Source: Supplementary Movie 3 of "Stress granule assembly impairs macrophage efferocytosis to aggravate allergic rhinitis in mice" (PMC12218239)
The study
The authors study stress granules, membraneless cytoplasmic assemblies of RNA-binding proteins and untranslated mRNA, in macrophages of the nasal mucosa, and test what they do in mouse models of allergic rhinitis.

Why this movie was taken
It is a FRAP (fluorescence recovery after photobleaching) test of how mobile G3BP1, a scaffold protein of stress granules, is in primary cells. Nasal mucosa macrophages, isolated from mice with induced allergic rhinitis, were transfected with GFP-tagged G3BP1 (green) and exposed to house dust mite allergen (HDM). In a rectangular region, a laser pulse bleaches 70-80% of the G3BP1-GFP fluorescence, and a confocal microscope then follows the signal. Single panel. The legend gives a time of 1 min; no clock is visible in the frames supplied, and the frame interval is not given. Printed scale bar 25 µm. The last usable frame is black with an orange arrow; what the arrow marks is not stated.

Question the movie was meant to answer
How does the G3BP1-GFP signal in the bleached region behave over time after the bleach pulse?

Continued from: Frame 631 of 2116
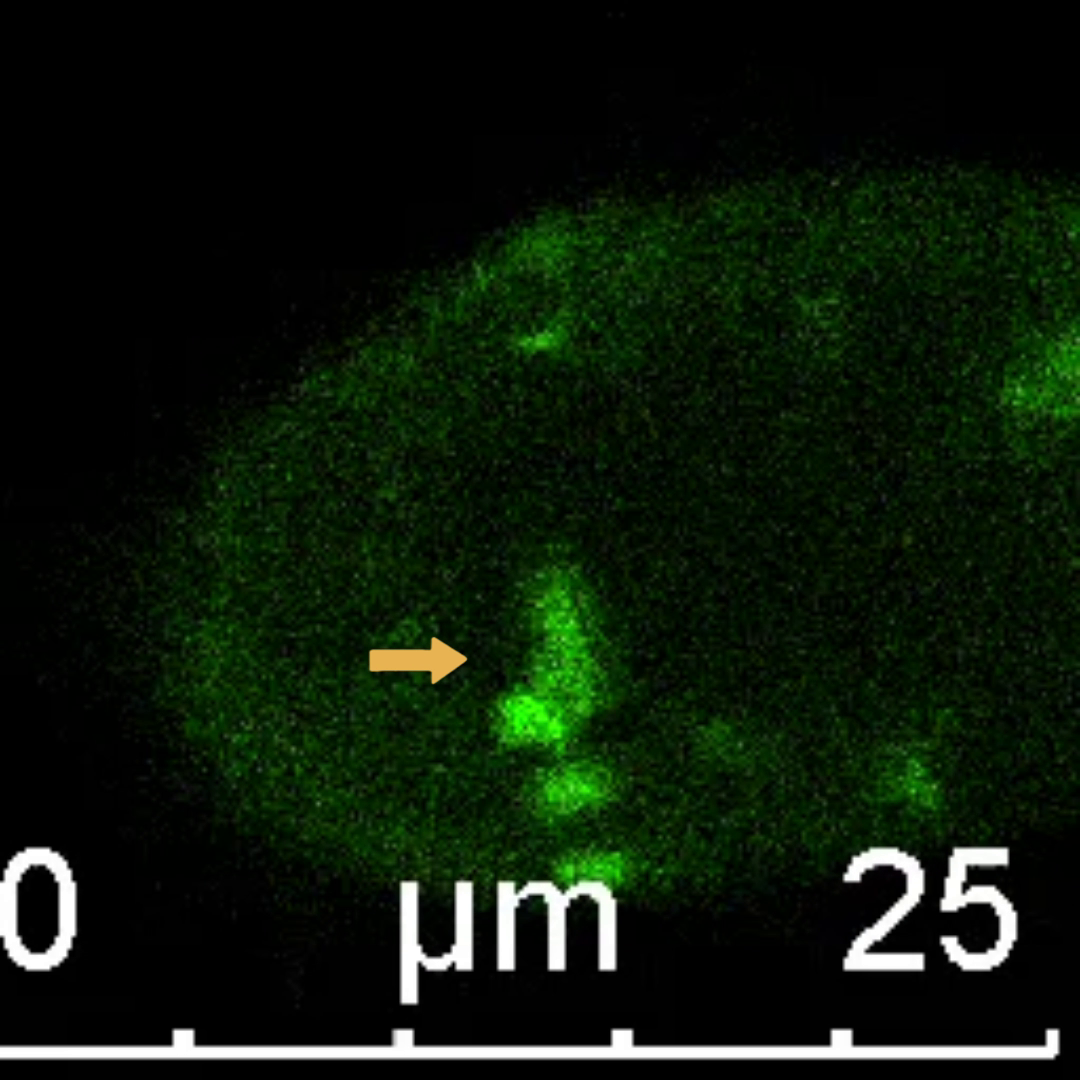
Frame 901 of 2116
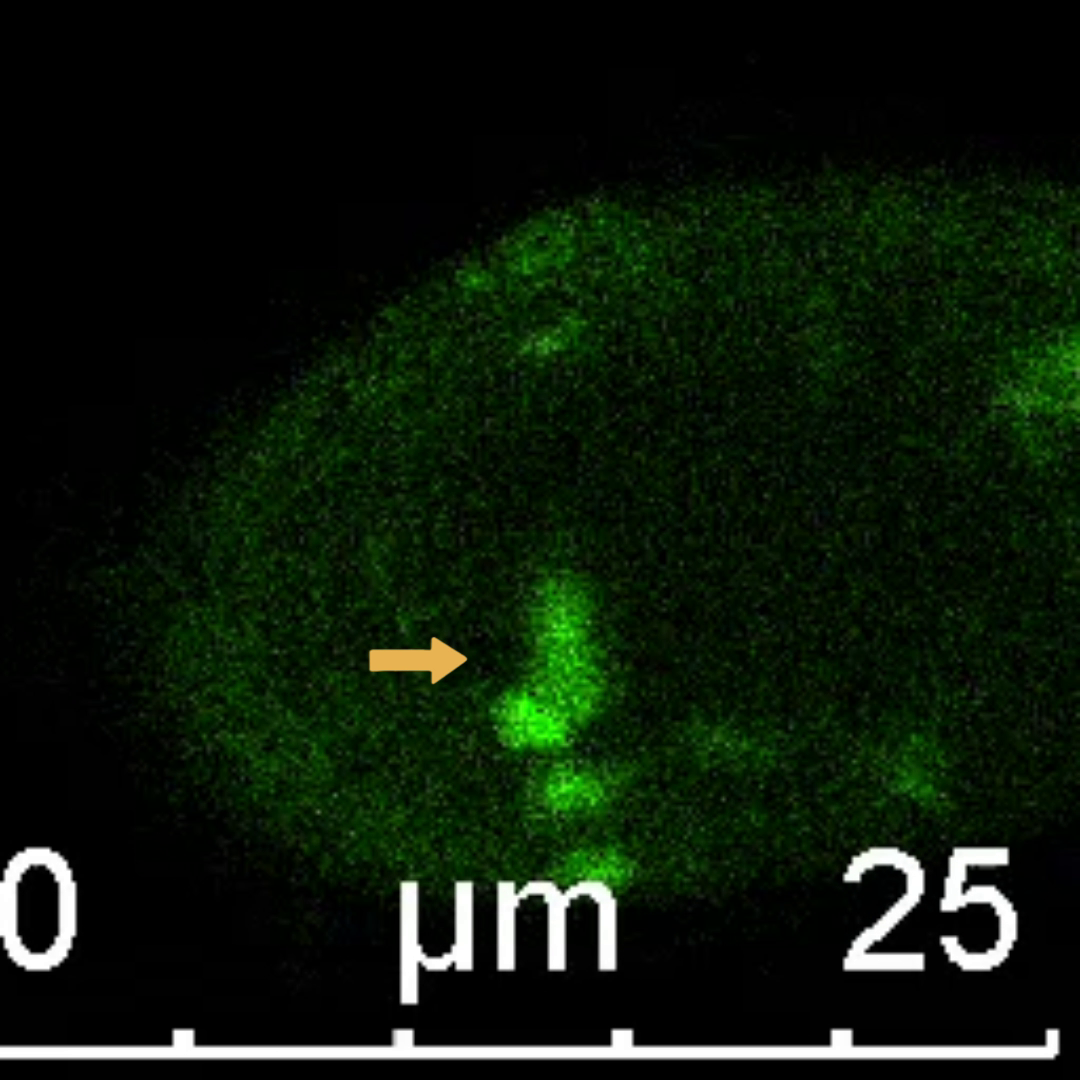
G3BP1-GFP is now being evened out inside the elongated granule rather than added to it. The bleached segment brightens a little further, while the upper end loses nearly a tenth of its signal, and the granule's total does not rise. Unbleached molecules drifting from the upper end into the bleached part, with dark ones going the other way, would do this. A slight sideways bend or tilt of the thin tip could add to it.

The rounder neighbour and the nearer small granule hold their signal, which makes fading from repeated imaging a weak explanation for either the tip's loss or the remaining shortfall. The small granule at the cell edge is partly hidden, so it is a poorer control. G3BP1 that exchanges slowly fits the shortfall better.

The bleach border inside the granule has faded, yet a step in brightness persists where the two bodies touch. G3BP1 may cross this contact poorly, as between separate condensates, or the neighbour may simply be denser or thicker. The notch also remains, so exchange still proceeds without visible fusion.

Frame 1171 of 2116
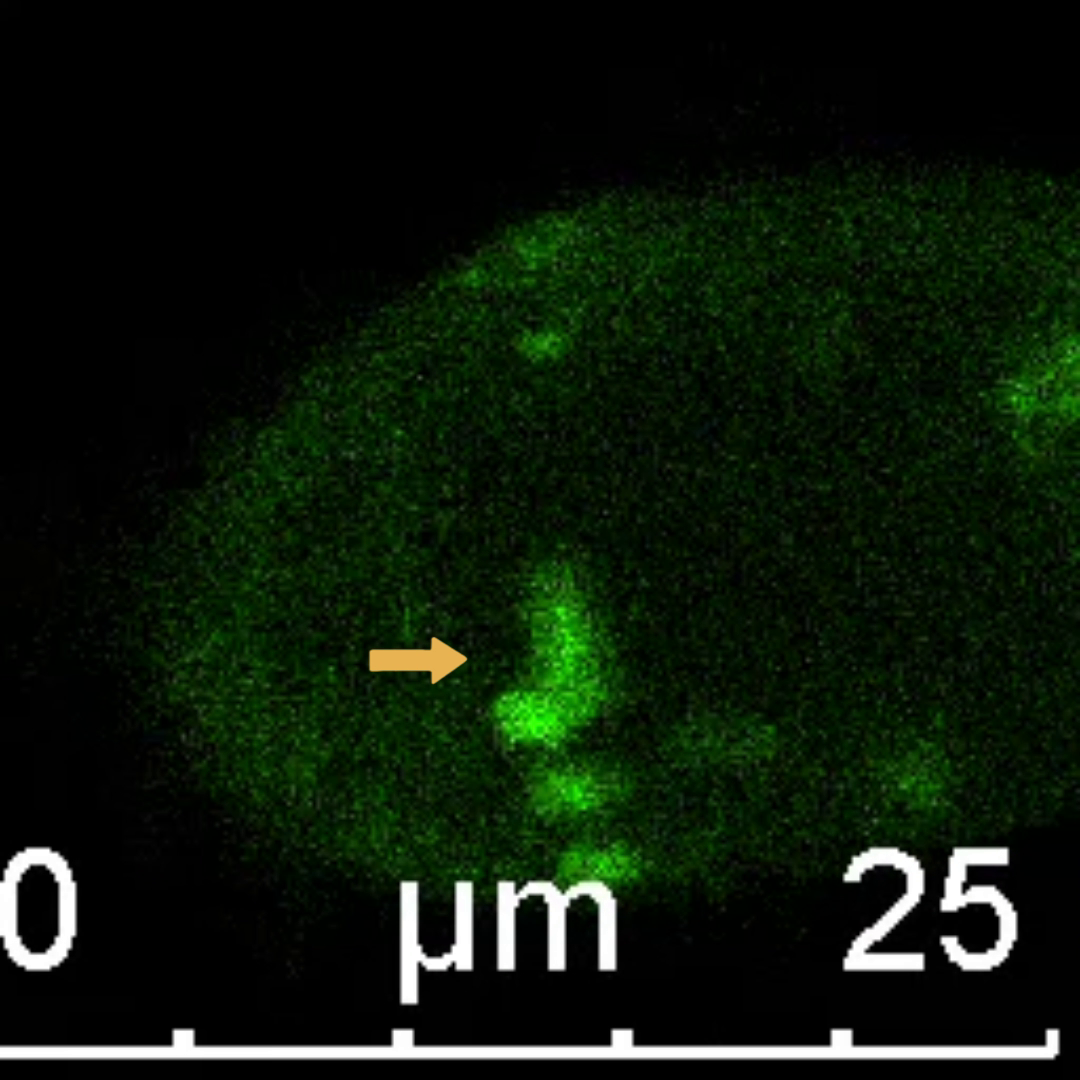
G3BP1-GFP still gains slowly in the bleached segment: averaged over neighbouring images, it has regained a little over two fifths of the displayed loss, a few points more than at the start of this interval. The change is far below single-image flicker, but it means exchange has not finished. A slow-exchanging fraction is therefore at work, though how much G3BP1 is effectively immobile cannot be read until the rise stops.

The granule's upper end, once its brightest remaining part after the pulse, is now no brighter than the bleached segment and looks more tapered, although it loses no more signal over this interval. Unbleached G3BP1 mixing out of this end would leave it so, but a small change in tilt or focus could too.

The rounder neighbour stays brighter, and both the step and the notch at the contact persist. That continues to fit limited exchange or a denser neighbour, with no visible fusion. The smaller granules also persist, so the cell shows no sign of dissolving its assemblies over this period.

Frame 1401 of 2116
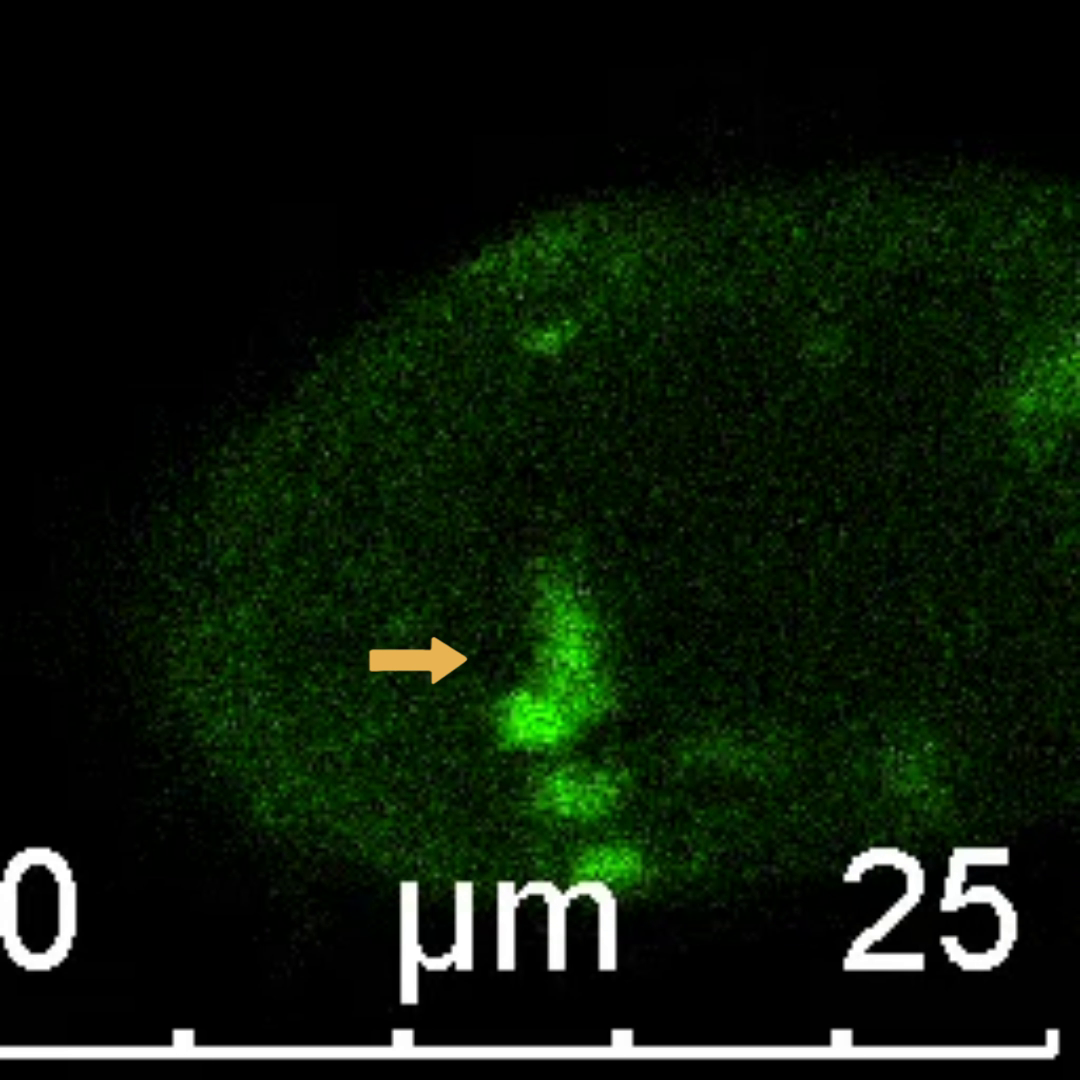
G3BP1-GFP in the bleached segment is nearly level, with a gain too small to separate from flicker. Fluorescent molecules are probably still entering and leaving almost in balance, while the remaining shortfall belongs mostly to a slow fraction.

The small granule at the nearby cell edge starts to move: it slides along the margin by roughly 0.3 µm while the touching pair stays where it was. Movement of the whole cell would have carried the pair too. The granule may be pulled by cytoskeletal transport or cortical flow, or may be rolling through the focal plane; the movie does not show which.

The elongated granule's upper end remains faint and tapered but loses no clear signal here. Unbleached G3BP1 may have left this end as dark molecules mixed in, but a thinner tip or slight tilt out of focus would look the same. The rounder neighbour remains brighter and the notch persists, so the two bodies still show no visible fusion. The smaller granules also remain, which suggests that the macrophage is maintaining its assemblies rather than dissolving them.

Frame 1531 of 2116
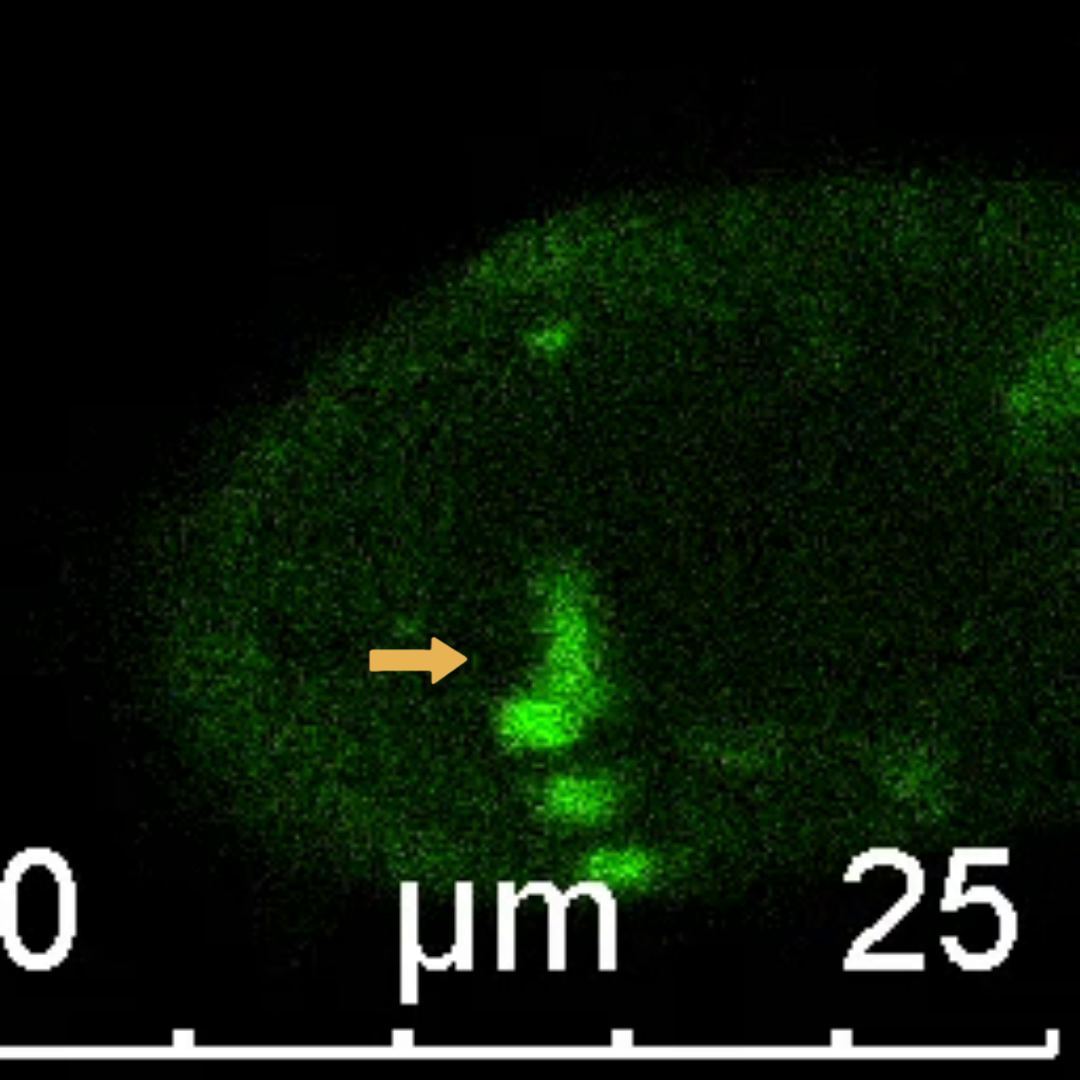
The small granule at the cell edge keeps sliding along the margin, by about another 0.2 µm, and the next small granule drifts about 0.1 µm away from the touching pair. The pair itself hardly moves, so these are separate local movements rather than a shift of the whole cell. Motor-driven transport, cytoskeletal flow or tilting through focus could each produce them.

G3BP1-GFP in the bleached segment is level or very slightly up, while the elongated granule's upper end is a few percent fainter once neighbouring images are averaged. Single images vary more than that, but the averages fit continued mixing of bright and dark G3BP1 along the granule. A small tilt of the tip remains possible. The granule's total signal is unchanged, so molecules entering and leaving it are close to balanced.

The rounder neighbour stays brighter across the contact and the smaller granules keep their signal, so continued imaging is not visibly depleting the cell's assemblies. None of the granules fuses, splits or dissolves.

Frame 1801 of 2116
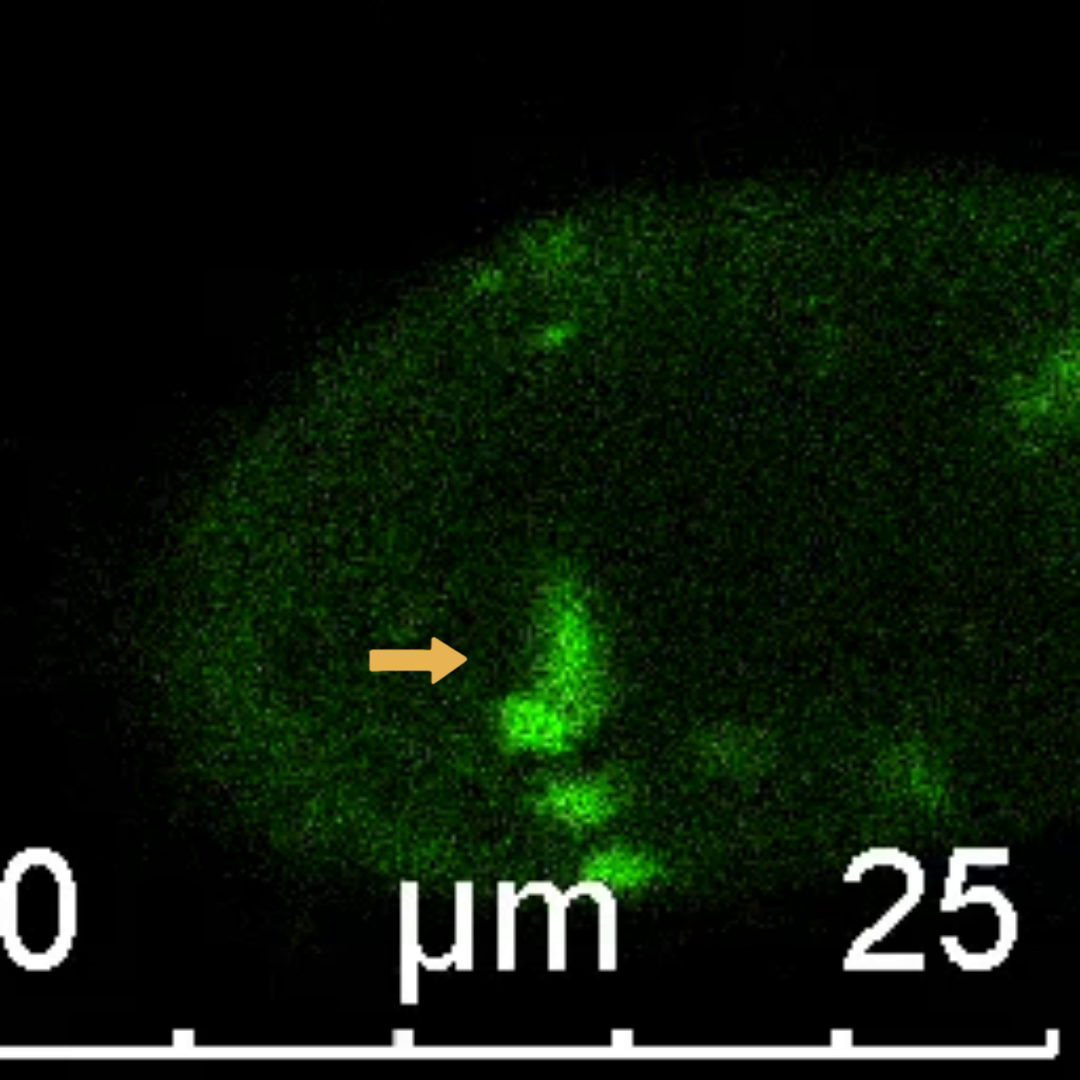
G3BP1-GFP in the bleached segment does not change measurably over this interval, and neither does the granule's upper end. Fluorescent molecules are probably entering and leaving nearly in balance, with the remaining shortfall still held as dark, slowly exchanging G3BP1.

The rounder neighbour looks smaller and dimmer in some single images, but its average signal is the same as before, so this is flicker rather than G3BP1 being donated to the segment. The small granule just beyond it is also as bright as before. Fading from repeated imaging is therefore slight in these assemblies, although a patch at the far side of the cell slowly loses signal, which could be fading or focus.

The granule at the cell edge has stopped its slide and stays near its new place, while the next one has settled slightly farther from the pair. The step in brightness and the notch between the touching bodies persist, and no granule fuses or dissolves, so the macrophage still maintains its assemblies.

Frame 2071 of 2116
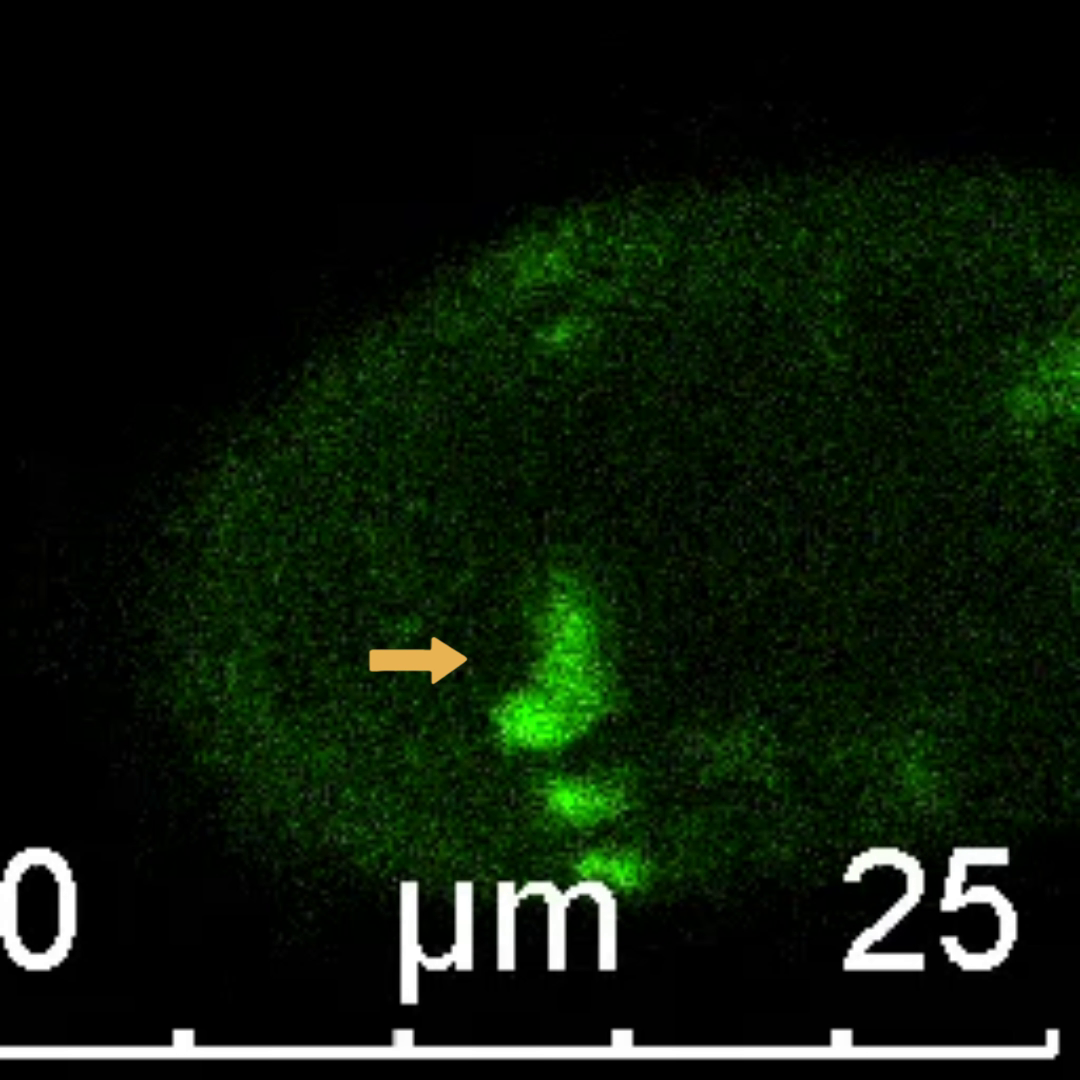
G3BP1-GFP in the bleached segment edges up again: averaged over neighbouring images, it has now regained about half of the displayed loss. The rounder neighbour is level or slightly brighter too, so a small focus change could contribute, but the rise continues the slow trend since the fast phase ended. Exchange is therefore still under way and no true plateau has been reached. The granule at the cell edge slips back slightly.

Over the whole recording, G3BP1 behaves as a scaffold that partly turns over: fluorescent molecules refilled a darkened region, quickly at first and then more slowly, inside a granule that largely kept its shape. The later gain in the segment went with a loss at the upper end, which fits molecules mixing along the granule, or a slight tilt. The persistent notch, with no visible fusion, means this molecular mobility does not by itself show that the whole granule flows like a simple liquid.

The remaining deficit is probably mostly slow or bound G3BP1, since the pulse took only about a tenth of the fluorescence in this section. Without a frame interval or an unsaturated baseline, neither a half-time nor a mobile fraction can be assigned.

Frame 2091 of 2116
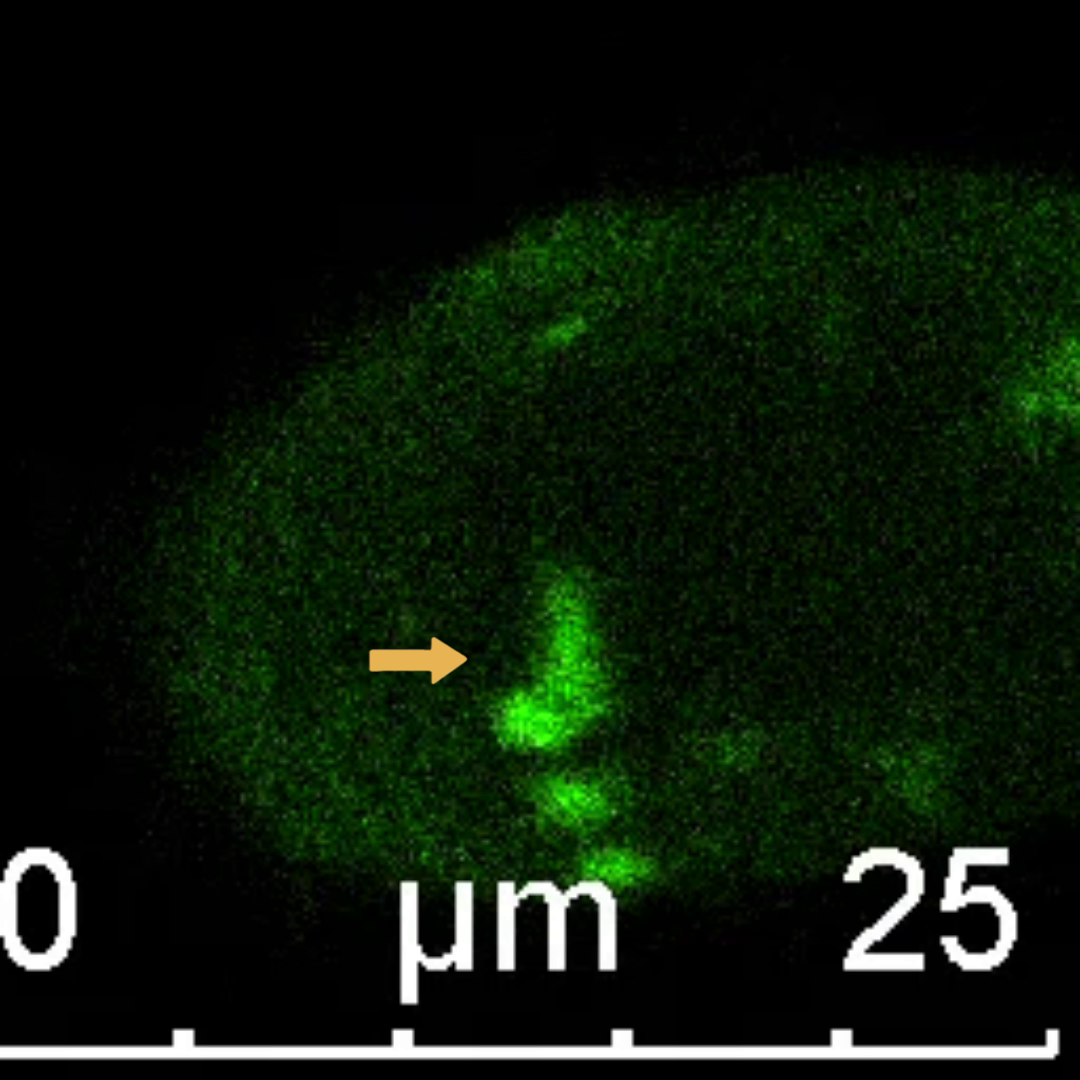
The macrophage's G3BP1-GFP assemblies do not change beyond flicker over this short stretch, so the bleached segment ends at about half of its displayed loss. The elongated granule looks slightly slimmer and the rounder neighbour a little less intense than in the previous frame. A diffuse patch near the opposite cell edge also fades, and changes this small and scattered fit noise or a slight focus shift better than G3BP1 leaving one granule. Only two or three newly acquired images lie in this interval, so it is too brief to test whether the slow recovery has ended.

The segment remains refilled and the notch beside its neighbour persists, so the reading stands: some G3BP1 exchanges while the granule keeps its architecture. The unrecovered part probably belongs mainly to slowly exchanging or bound protein, with a smaller share lost to the pulse.

